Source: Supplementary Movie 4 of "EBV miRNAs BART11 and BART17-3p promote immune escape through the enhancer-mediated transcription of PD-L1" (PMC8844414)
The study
The authors work with nasopharyngeal and gastric carcinoma cell lines, patient tissue and mouse xenografts, and test whether EBV-encoded microRNAs affect PD-L1 in tumour cells and the T cells that meet those tumour cells.

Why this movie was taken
It is the microRNA-treated half of a pair; Movie 3 is the negative control. AGS cells (human gastric carcinoma, EBV-negative) were transfected with EBV-miR-BART11 and EBV-miR-BART17-3p mimics, stained with the live-cell dye CM-DiI (red), and co-cultured with activated human primary T cells labelled with the live-cell dye CMFDA (green) at 1 tumour cell to 10 T cells. Red marks living tumour cells, green marks living T cells, and bright field (grey) shows all cells, living or apoptotic. A single panel overlays the three channels, from a high-content screening system, ×400. No clock or scale bar is visible in the frames supplied; frame interval and total duration are not given.

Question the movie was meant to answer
What is the status of the T cells over time when they are co-cultured with tumour cells carrying these two microRNAs?

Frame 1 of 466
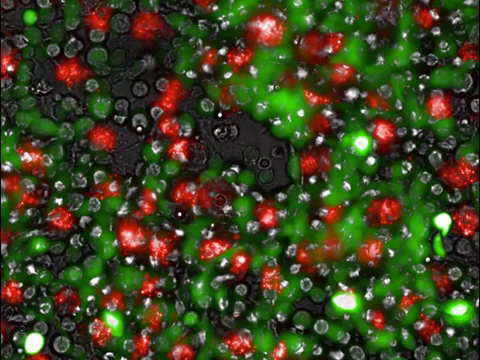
Two human cell populations share this dish: AGS gastric carcinoma cells carrying mimics of two EBV microRNAs, and activated primary T cells added at ten per tumour cell. Activated T cells normally crawl over targets, form synapses and kill with perforin, granzymes and Fas ligand. In other systems, PD-L1 on a tumour cell engages PD-1 on the T cell and recruits SHP2, which damps receptor and CD28 signalling and can leave T cells exhausted or dying. If the microRNAs change PD-L1, T-cell survival should shift relative to the control; the movie does not show PD-L1 itself.

At the start both populations are largely dye-positive. Tumour cells hold CM-DiI in membranes and puncta, many of them granular and clustered, with T cells packed against them. CMFDA, trapped inside cells after esterase cleavage, is very uneven: a few cells are intensely loaded, while most of the signal is weaker and merges into broad patches, probably crowded or out-of-focus cells. Many small round cells show little CMFDA in bright field; they may be poorly labelled or already dying, so dimness alone cannot mean death. Contact is established, but one frame cannot show killing or inhibition; loss of CMFDA within followed cells, with shrinkage or blebbing, would be more telling.

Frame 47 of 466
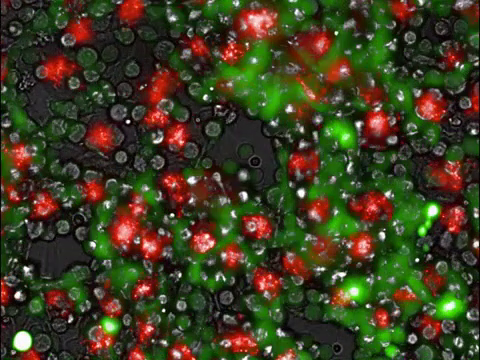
Some CMFDA-labelled cells are losing dye or breaking up, while most tumour cells keep CM-DiI, so early damage seems to fall more on the T-cell-labelled population. The clearest case is an intensely labelled cell beside a granular tumour cell: it shrinks, and with its elongated neighbour it becomes a chain of small beads. That resembles apoptotic fragmentation, although a stretched, motile cell could also bead. Two other bright cells dim, one of them close to a CM-DiI-positive cell, and weaker CMFDA fades across much of the field. Leakage through failing membranes could explain this; bleaching may contribute, but one cell stays saturated, which could mask its own loss.

Smooth-edged, cell-free gaps also widen as the surrounding layer pulls back, suggesting contraction or weakened adhesion. Some broad CMFDA patches may therefore be a spread, adherent layer that acquired dye, not only crowded T cells as I proposed. Whether PD-L1 drives any of this needs the control.

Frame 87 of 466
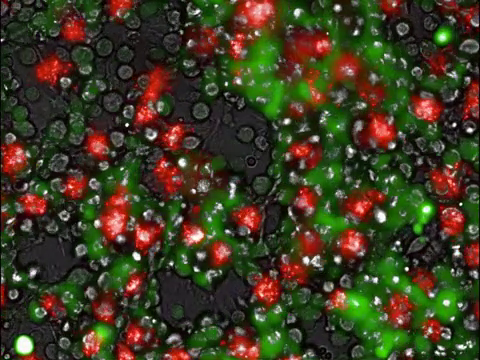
CMFDA-labelled cells keep failing one at a time, while nearly all tumour cells stay CM-DiI-positive. One intensely labelled cell beside a tumour cell holds its dye at first, then loses most of it abruptly while its neighbours change little. That fits sudden loss of membrane integrity better than bleaching, though the cell could also have left focus. Two others near the lower tumour cells fade more gradually into the surrounding signal. The beaded chain stays in place and its trailing beads shrink and fade, which favours fragmentation over the motile cell I allowed for earlier. Not every labelled cell is failing: a bright round one enters at the field's edge and shifts position.

The adherent layer also keeps retracting. The central gap widens, and late in the interval a new one opens between tumour clusters, with concave, taut-looking edges. Contractile tension is probably outpacing weakening adhesion. Surviving tumour cells do not prove inhibition; the cause of T-cell loss remains open.

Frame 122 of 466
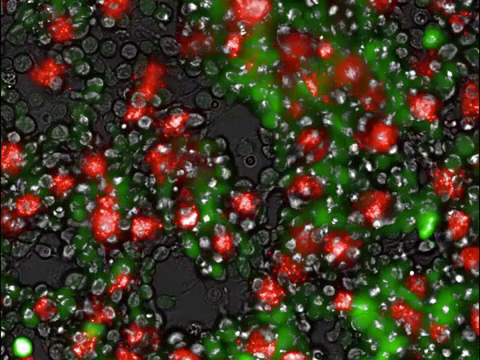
The CMFDA-labelled population keeps weakening, but not every change is death. The beaded chain near the tumour cells at the field's edge draws together, first into adjoining lobes and then into one smooth, bright, elongated body. Apoptotic fragments would not be expected to rejoin, so I was wrong to favour fragmentation: this is more likely a stretched, motile cell, or two that touch, with dye retention implying an intact membrane. The bright round cell that arrived earlier broadens and dims, which could be swelling with leakage, spreading or defocus. The labelled cell against a lower tumour cell also fades, as do several broad patches, while tumour cells stay CM-DiI-positive and none visibly breaks up.

The tumour-T-cell layer rearranges mostly at the end. Its lower projection retracts, rounding out the lower gap, while cells crowd into the central one. Contraction is therefore redistributing cells locally, not simply widening every gap.

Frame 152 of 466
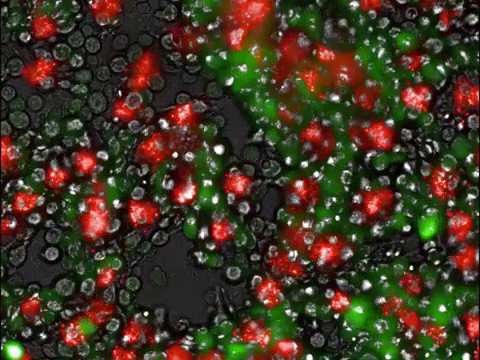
Labelled T cells continue to lose CMFDA, but unevenly. The patchwork around the lower tumour clusters breaks into separate, weaker spots, and the round cell that arrived earlier dims further. The rejoined body at the field's edge keeps its dye and rounds up, supporting an intact cell. One saturated cell beside a tumour cell also persists, so bleaching alone is a poor explanation. More CMFDA-poor cells look round and refractile, one becoming conspicuous at the central gap's margin; rounding or detachment could precede death but does not prove it.

Most tumour cells keep CM-DiI, but I leaned too hard on that as survival: this membrane dye can persist in dead cells, whereas cytosolic CMFDA escapes when membranes rupture. One dim, increasingly grainy tumour cell could be deteriorating.

Late in the interval, the layer shifts abruptly: the lower gap enlarges as cells above pull away, while the labelled mass moves into the central gap, narrowing it. Stored tension is probably being released where adhesion gives way.

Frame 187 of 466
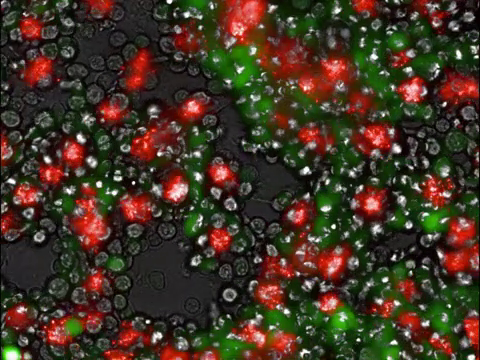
The multicellular layer tears further apart, and one T cell I had taken for intact now loses CMFDA. The rejoined, dye-rich body near the edge tumour cells stays bright through most of the interval, then dims and broadens late. That weakens my reading of it as a healthy survivor: its membrane may be leaking, though flattening or defocus could also spread its signal. The saturated cell beside a lower tumour cell still holds its dye, so loss remains cell by cell.

The central gap reopens gradually, then sharply, as tumour-T-cell groups separate on either side, reversing its earlier narrowing. A thin process still spans it, probably a remaining tether or retraction fibre. Another gap clears to the side of the lower one, consistent with tension outpacing adhesion.

The grainy tumour cell stays dim; a pale rounded body appears over it, then is lost among small fragments. This could be a bleb on a dying tumour cell or an overlying T cell, so damage may not be confined to T cells.

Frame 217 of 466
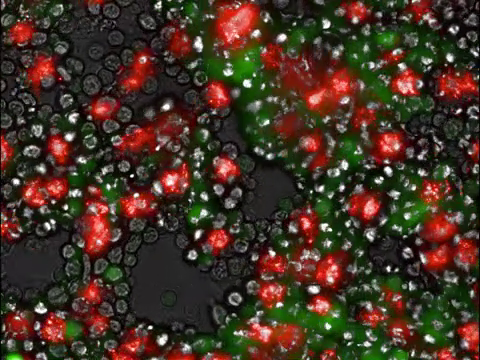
CMFDA loss reaches more of the brightest T cells, while some tumour cells stay active. The rejoined body near the edge tumour cells, already dimming, collapses into a diffuse patch. A bright cell beside a lower tumour cluster keeps its dye through most of the interval, then fades and broadens near the end. Membrane leakage fits this late, cell-by-cell loss, though flattening or defocus remains possible. In the lower gap, an irregular, weakly labelled cell rounds up early and then barely moves, consistent with lost adhesion and motility but not proof of death.

One CM-DiI-positive tumour cell moves steadily into the narrow upper end of the central gap, and another changes from compact to angular, extending a corner late. Such movement and reshaping suggest living, adherent cells better than retained dye does, although neighbours may be pulling them.

The process across the central gap disappears, yet the gap rounds off rather than springing wider, so that tether probably carried little tension.

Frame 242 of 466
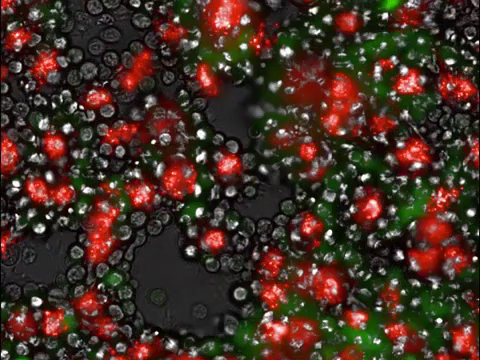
The T-cell-labelled population keeps losing CMFDA while the layer changes where it is tearing. The large labelled patch beneath the upper tumour cluster stays strong at first, then drains over the second half of the interval; the elongated patch between the tumour clusters opposite weakens only at the end. Such staggered loss fits local leakage better than uniform bleaching, although cells leaving focus could also contribute.

The central gap opens sharply at its upper end as its lower part flattens and small round cells fill in between. The tumour cell I described entering that upper end now draws back and elongates, so neighbours may well have been moving it. The opposite edge blurs as the gap opens, suggesting that cells there are lifting off the substrate. Another tumour cell beside this region broadens early, compatible with spreading.

In the lower gap, the rounded, weakly labelled cell drifts and dims, and a pale cell joins it, probably loosely attached. Neither shows clear apoptotic fragmentation.

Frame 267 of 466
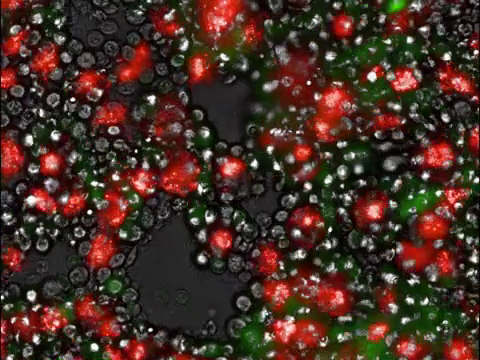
Tumour cells now round up and separate, so weakening adhesion involves them as well as the T-cell-labelled population. The tumour column beside the lower gap stays continuous at first, then narrows and parts into two compact groups late in the interval. Above it, an angular tumour cell draws in to a smooth oval by mid-interval, and the elongated cell at the top of the central gap retracts and rounds, widening that gap. This suits loss of substrate grip under tension; it could also precede death, but none clearly blebs or fragments.

CMFDA keeps weakening in the patches around the upper and lower tumour clusters, yet one patch beside the edge tumour group stays strong, again arguing against uniform bleaching. Nearby, pale blurred bodies appear from mid-interval, probably cells lifting out of focus as their tumour neighbour shifts away.

In the lower gap, the pale cell drifts up beside the fading, weakly labelled cell. Both are probably loosely attached; contact alone does not show an immune synapse.

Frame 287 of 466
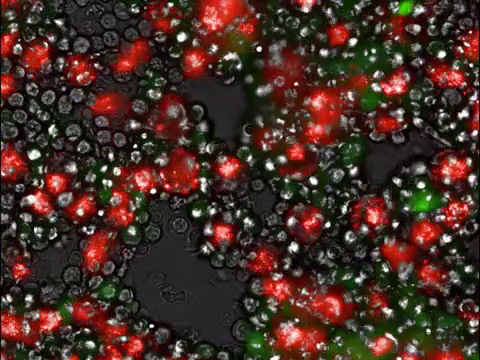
The layer tears in a new place, between the central tumour groups and those near the edge. The pale, blurred bodies I described there as lifting cells did precede detachment: a small clearing appears early, then widens steadily into a cell-free gap, and a thin, stretched process is left along its upper margin, probably a retraction fibre or strained cell. Close by, a smooth tumour cell draws into a wedge and parts from its neighbours while keeping CM-DiI, so it is being pulled or is actively reshaping.

The CMFDA patch beside the edge tumour cells becomes more compact and vivid, and a smaller labelled spot emerges near the upper tumour cells. Since retained dye cannot increase by itself, contraction, regained focus or arrival is likelier than recovery, while surrounding patches keep fading.

In the lower gap, the two loose cells lose their remaining CMFDA but then part ways: one keeps a faint, round outline, while the other puts out a bright bud late in the interval and ends as a ragged, angular body. That looks more like one failing cell beside a quiet, ghost-like neighbour than an interacting pair. Cells also enter the gap's upper end.

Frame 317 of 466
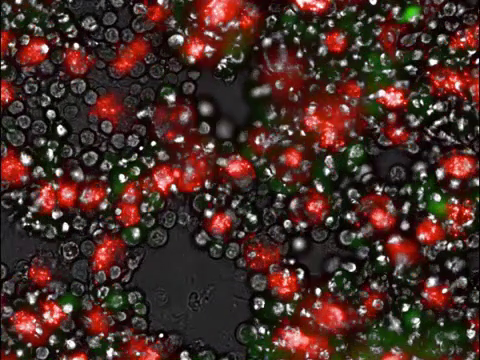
Tumour cells now show signs of damage themselves, while CMFDA loss reaches the patch that had looked most secure. The large rounded tumour cell in the centre and the dim, grainy one above it each develop a pale, dome-like surface by mid-interval, then lose their smooth outlines late. Swelling or blistering followed by collapse would suggest a failing membrane, whether from T-cell attack or culture stress, though an overlying cell could mimic a dome. Both keep some CM-DiI, which does not prove survival.

The labelled patch beside the edge tumour cells shrinks and weakens progressively, so its earlier brightening was not recovery. The spot near the upper tumour cells also fades, but a bright cell beyond it persists.

The recently opened gap there narrows as cells move or drift in, while blurred bodies appear in other openings, probably loosened cells. In the lower gap, the ragged body stretches into beads, then regathers; I called it collapsed too firmly, since residual motility is possible.

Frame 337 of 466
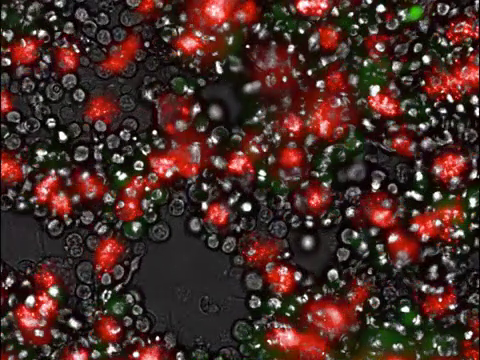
Tumour cells regroup while two more patches of CMFDA disappear beside them. Near the edge, two CM-DiI-positive groups stay separate at first, then abruptly join into an elongated band late in the interval; the fading CMFDA patch next to them shrinks and is lost as they close over it. Another patch goes dark as three lower tumour cells gather into one compact cluster. Leakage could explain both losses, but displacement or masking by the tumour cells is also plausible, so my earlier reading of the edge patch as simple dye loss is less secure. The intense cell in the far upper corner instead rounds up and keeps its dye, arguing for an intact membrane.

The gap near the edge fills further as loose cells enter and a tumour cell shifts to its margin, while a clearing between the central and lower tumour groups widens around a blurred, probably detached cell. In the lower gap, the ragged body drifts and compacts without clear crawling, weakening my suggestion of residual motility.

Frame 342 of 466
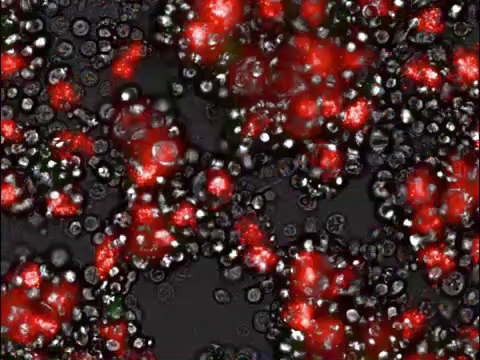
The T-cell population looks almost free of CMFDA here, while tumour cells keep CM-DiI and sit in larger clusters, but this scene cannot simply follow frame 337. Ordinary recorded steps leave most cells recognisable in place; this one rearranges every tumour group at once and cuts the CMFDA-positive area from about 2% of the field to about 0.2%. A splice or missing recording time is far likelier than a sudden wave of death, so the change cannot time T-cell loss.

What the scene does show is still informative. Small round cells crowd the field, so departure alone cannot explain the missing dye. Leakage from dead or dying T cells fits, and the many pale, ghost-like outlines support it, though bleaching could contribute. Only faint CMFDA remains, chiefly beside the lower tumour groups. The intense upper-corner cell is no longer identifiable, so its earlier intactness cannot be followed.

Tumour groups are drawn together and a broad gap lies between the central and edge clusters, consistent with contraction and lost adhesion. A central tumour cell carries a sharply rimmed, rounded body, either a large blister or vacuole, or an overlying or engulfed cell, so tumour viability remains uncertain.

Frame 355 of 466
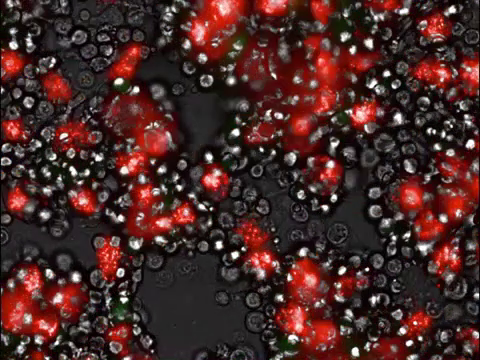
The co-culture stays in a late-looking state, with most T cells lacking CMFDA, but its scenes probably run backwards here. The T cell perched below an upper, elongated tumour cell brightens step by step, from barely detectable CMFDA to a clear rim. A leaking cell cannot regain dye, so reversed order fits well, although regained focus could mimic this in one cell. Readings that depend on direction are therefore unsafe.

As shown, the rimmed body on the central tumour cell keeps its place and CM-DiI glow while bright, creased folds appear along its upper margin. Read in reverse, folds give way to a sharp, smooth rim, which would be reshaping or re-inflation rather than collapse. The body is much wider than the small round cells nearby, so an engulfed T cell now looks less likely than a blister on the tumour cell or a second tumour cell on top. The dim, mottled neighbour stays enlarged, compatible with damage.

A tumour cell near the left-hand clearing also changes between a spread and a compact shape, so it is still reshaping or being pulled. Small round cells remain packed around tumour cells, two perched on one lower cell, without clear CMFDA, so contact outlasts dye retention. The faint spots left show that dye loss is not complete.

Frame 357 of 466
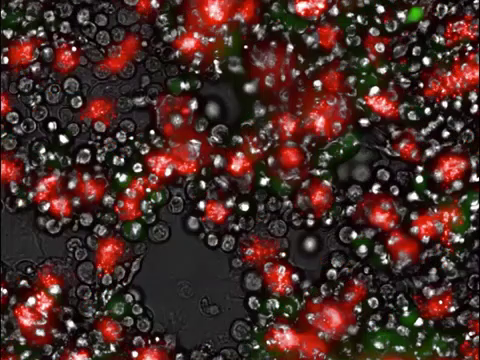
The T-cell population cannot have recovered in so short a step, because a cell that has leaked CMFDA does not regain it. Yet labelled patches are back around the lower tumour clusters and near the edge, with an intensely loaded cell in the far upper corner. The tumour cells have regrouped at once too, and the ragged body in the lower gap and the blurred, probably detached cell in its own clearing are where they were at frame 337. The resemblance to that frame is as close as between neighbouring scenes, so this is most likely its true next step, with the intervening scenes inserted from another time. A change in exposure could brighten dye but not rearrange cells.

My account of near-complete CMFDA loss, and of the rimmed and folded tumour cell, therefore probably belongs to a later time and cannot be timed from frame order. At this moment T cells are mixed: some retain dye, while many round, CMFDA-poor cells still crowd CM-DiI-positive tumour cells.

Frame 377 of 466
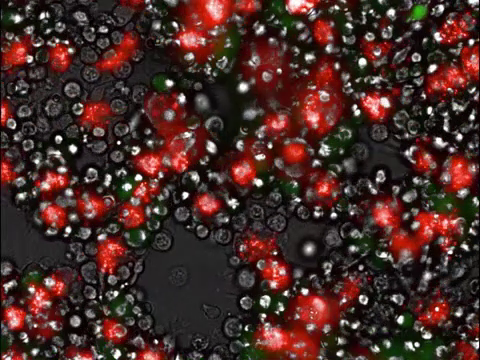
Some T cells appear to remain alive after losing most of their CMFDA. A small, dye-poor cell between the central and edge tumour groups draws out from round into a pear shape, holds a tail, then shortens at the end. That resembles the polarised body of a living lymphocyte better than a dead one, though neighbours could be stretching it. I therefore leaned too heavily on dye loss as death. The intense upper-corner cell keeps its dye and rounds up, and most weaker patches change little, so this is not a wave of leakage.

In the lower gap, the ragged body pales to a thin, hollow-looking outline, suggesting emptying or collapse, while a rounded cell settles into focus above it.

Tumour contacts loosen again. The edge band parts late into two groups, and the neighbouring gap clears of blurred, probably floating cells. Two central tumour cells broaden beneath smooth, pale-rimmed domes while retaining CM-DiI; this could be swelling, spreading or overlying cells.

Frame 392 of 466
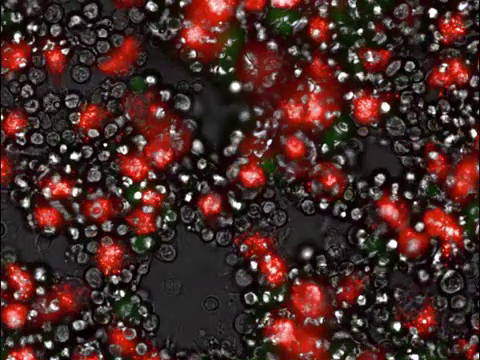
CMFDA-labelled T cells keep declining in number, but not all of the loss is leakage. The intense upper-corner cell moves to the field boundary and then out of view, so its disappearance does not show death; this also weakens any reading of its absence at frame 342 as dye loss. Patches beside the edge and lower-corner tumour groups fade early, whereas a round cell touching a lower tumour cluster keeps modest CMFDA throughout, consistent with an intact membrane.

Tumour-cell damage looks more convincing. The smooth domes over the two central cells are lost early, and creased folds now lie over them, as swollen membranes would look on collapsing; overlying cells remain possible. Another CM-DiI-positive cell nearby develops a rounded rim, perhaps a new blister. The cause could be T-cell attack or culture stress.

The central gap lengthens and the clearing above the lower tumour group widens, so adhesion still yields. In the lower gap, the hollow outline relaxes from irregular to circular without travelling, more like a swollen ghost than a crawling cell.

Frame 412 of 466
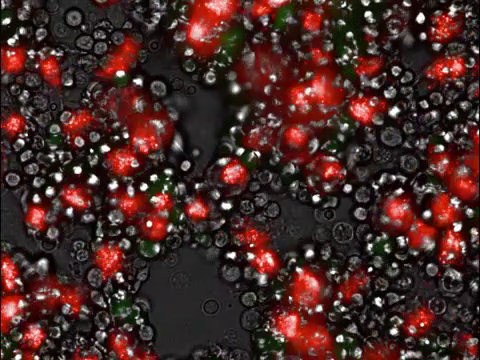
Tumour cells keep shifting past one another, while the remaining CMFDA-positive cells change little. The movements do not all tighten groups: two neighbouring CM-DiI-positive cells on the left move apart by about half a tumour-cell width, one inching toward the central column, and an elongated edge cell resolves early into two compact bodies, consistent with rounding or separation of two cells. Local tension probably redistributes the loose T cells too: the small gap near the edge fills, while the clearing above the lower tumour group opens.

The folds over the tumour cell beside the central gap smooth out and CM-DiI fills a rounded dome again. I called collapse too convincing, since a ruptured membrane would not readily re-inflate; shifting overlying cells or reversible blebbing fit better. Another tumour cell below that gap gains a broad pale rim, possibly a blister.

A bright cell at the gap's margin draws into a tapered shape, either crawling or tethered. The round CMFDA-positive cell touching the lower cluster persists, whereas a patch beside the central tumour cells fades. In the lower gap, the hollow outline stays circular and still, supporting a dead ghost.

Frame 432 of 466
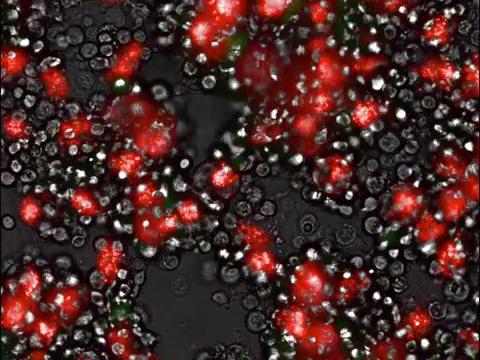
The tumour cells keep pulling into tighter groups, while CMFDA-positive T cells decline only slightly. The lower-corner tumour cells, spread and blurred at first, gather early into a compact cluster of distinct granular cells. The lone CM-DiI-positive cell above them stretches steadily from round to elongated, reshaping itself or being pulled between contacts. Tumour cells below the central gap close into one band late.

The round T cell touching that band keeps CMFDA until near the end, then dims. Leakage is possible, but the tumour cells are closing over it, so masking or defocus could contribute. A T cell beneath an upper elongated tumour cell instead becomes sharp and round with a CMFDA rim, probably regained focus.

Folds return over the tumour cell beside the central gap, favouring reversible blebbing or moving overlying cells over one-way rupture. Below the gap, another tumour cell keeps a broad pale rim around an off-centre CM-DiI core, compatible with a persistent blister.

The hollow outline in the lower gap disappears after staying put, probably a loosely held ghost detaching.

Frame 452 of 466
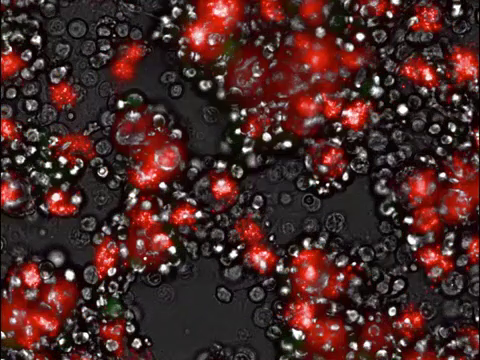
Tumour cells and attached T cells keep separating by local pulling. Most of the tearing seems to come in one step at the end, but two of the misplaced scenes fit into that step: frame 347, then frame 342. They show the pulling to be progressive. Over them a clearing opens between the left-hand tumour cells and the central column as its small round cells thin out, and the central group parts from the elongated tumour cell above it. The CMFDA-rimmed T cell stays with the central group and dims, so it lost contact with the upper cell; its signal is weaker still at frame 342 than at the end, so defocus contributes, alongside possible leakage. The weak patches beside the edge and central groups also fade, leaving one modest patch near the lower-left cluster.

The folded tumour cell by the central gap becomes a sharply rimmed dome by mid-interval and keeps it, and a similar rim appears above it late. Frame 352 belongs just before that change, so the true sequence runs from folds to dome, the reverse of how I first saw it. Repeated rounding suits reversible blebbing or overlying cells better than one-way collapse.

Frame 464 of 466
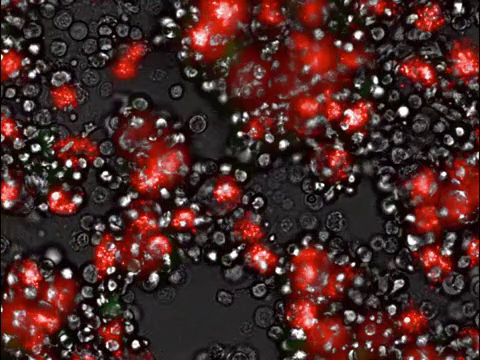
The co-culture ends with most T cells poor in CMFDA and most tumour cells still holding CM-DiI. The T cell on top of the central tumour group loses most of its CMFDA rim but remains there as a pale, round body, so for this cell leakage, bleaching or defocus explains the loss better than departure. A weak patch persists near the lower-left cluster, so dye loss is incomplete.

The sharply rimmed dome on the central tumour cell loses its smooth outline and becomes creased, as does the one above it; failing membrane, reversible blebbing or an overlying cell could each do this. The misplaced scenes at frames 342–355 cannot support a collapse, since in true order they lead from folds to dome.

All this happens in one early step; then even loose cells stand still, so the image is held rather than the cells arrested. The outcome is compatible with PD-L1-mediated T-cell loss, but dye cannot prove death, and attribution to the microRNAs needs the control.

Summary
Activated T cells should kill tumour targets, but in other systems PD-L1 on a target engages PD-1, which recruits SHP2 and damps T-cell signalling (PMC8121797). Here, CM-DiI-labelled AGS cells carrying two EBV microRNA mimics met CMFDA-labelled T cells. No clock is shown; the film is 93 scenes, most held for five frames, so times are frame numbers and "abrupt" means within one scene step. At frame 1, CMFDA covered about 40% of the field in patches and a few intensely loaded cells. It fell unevenly, cell by cell, to about 16% at frame 187, 3% at 317 and 0.2% at 464. Many small round cells stayed among the tumour cells, so departure alone cannot explain the loss. Most tumour cells kept CM-DiI. The mixed layer tore open gaps by frame 187, and tumour cells later gathered into broad clusters, prominent at 464, probably through contraction and weakened adhesion. From about 317, some tumour cells carried pale domes or folds that came and went. The scenes at frames 342–356 are misplaced: they belong between about frames 437 and 452 and are shown in reverse order. Frame 357 follows directly from frame 341.

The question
Answered for dye status, partly for T-cell survival. The T cells progressively lose almost all CMFDA while most tumour cells keep CM-DiI; frames 1, 187, 317, 377 and 464 show this. In the negative-control film, Movie 3, CMFDA-positive area falls only from about 40% to 19% of the field over a similar number of scenes. The HONE1 pair agrees: about 31% to below 0.1% with the microRNAs, 13% to 10% without. If imaging was matched, bleaching and ordinary dye loss cannot account for the extra fall. By the study's own dye criterion, few living T cells remain beside microRNA-carrying tumour cells, which is compatible with T-cell death. Limits remain: leakage, dye export, dilution by division and defocus can also reduce CMFDA (it fell 69% over seven days in cultured stem cells, PMC6593614), and a dye-poor cell changed shape like a living lymphocyte around frame 377. CM-DiI can persist in dead cells. Each condition is one field, and the treated AGS field starts with over twice the CM-DiI area of its control, so tumour density or staining was not matched. PD-L1 is not visible, so the link through PD-L1 is not tested here.

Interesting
Tumour cells gather into compact clusters as the layer tears (frames 187, 317, 464). Gaps open to a similar extent in Movie 3, so tearing is not specific to the microRNAs. Typical CM-DiI patch size rises nearly fourfold here and about 1.4-fold there, but the denser treated field could favour merging. Stronger tumour-cell adhesion, contraction or lost substrate grip could each act, and might limit T-cell access. I am confident of the regrouping, not its cause. Test with density-matched AGS cells alone, control mimics, and myosin or E-cadherin inhibition.

Some tumour cells alternate between smooth domes and folds (frames 377–464); placing the misplaced scenes correctly shows folds giving way to a dome around frames 437–442. This could be reversible blebbing with membrane repair, known to follow perforin attack in other tumour cells (PMC9288431), failing membranes, or overlying cells. Confidence is low to moderate. Test with confocal z-stacks, a membrane-impermeant DNA dye, calcium imaging and perforin-deficient T cells.

Many small round cells, probably T cells, stay against tumour cells after CMFDA is gone (frames 377, 464). They could be dead but adherent, or alive with exported or diluted dye. I am confident of the persistence, not their identity or viability. Test with a stable nuclear T-cell label plus caspase and annexin V reporters, T cells alone, and PD-1 blockade.

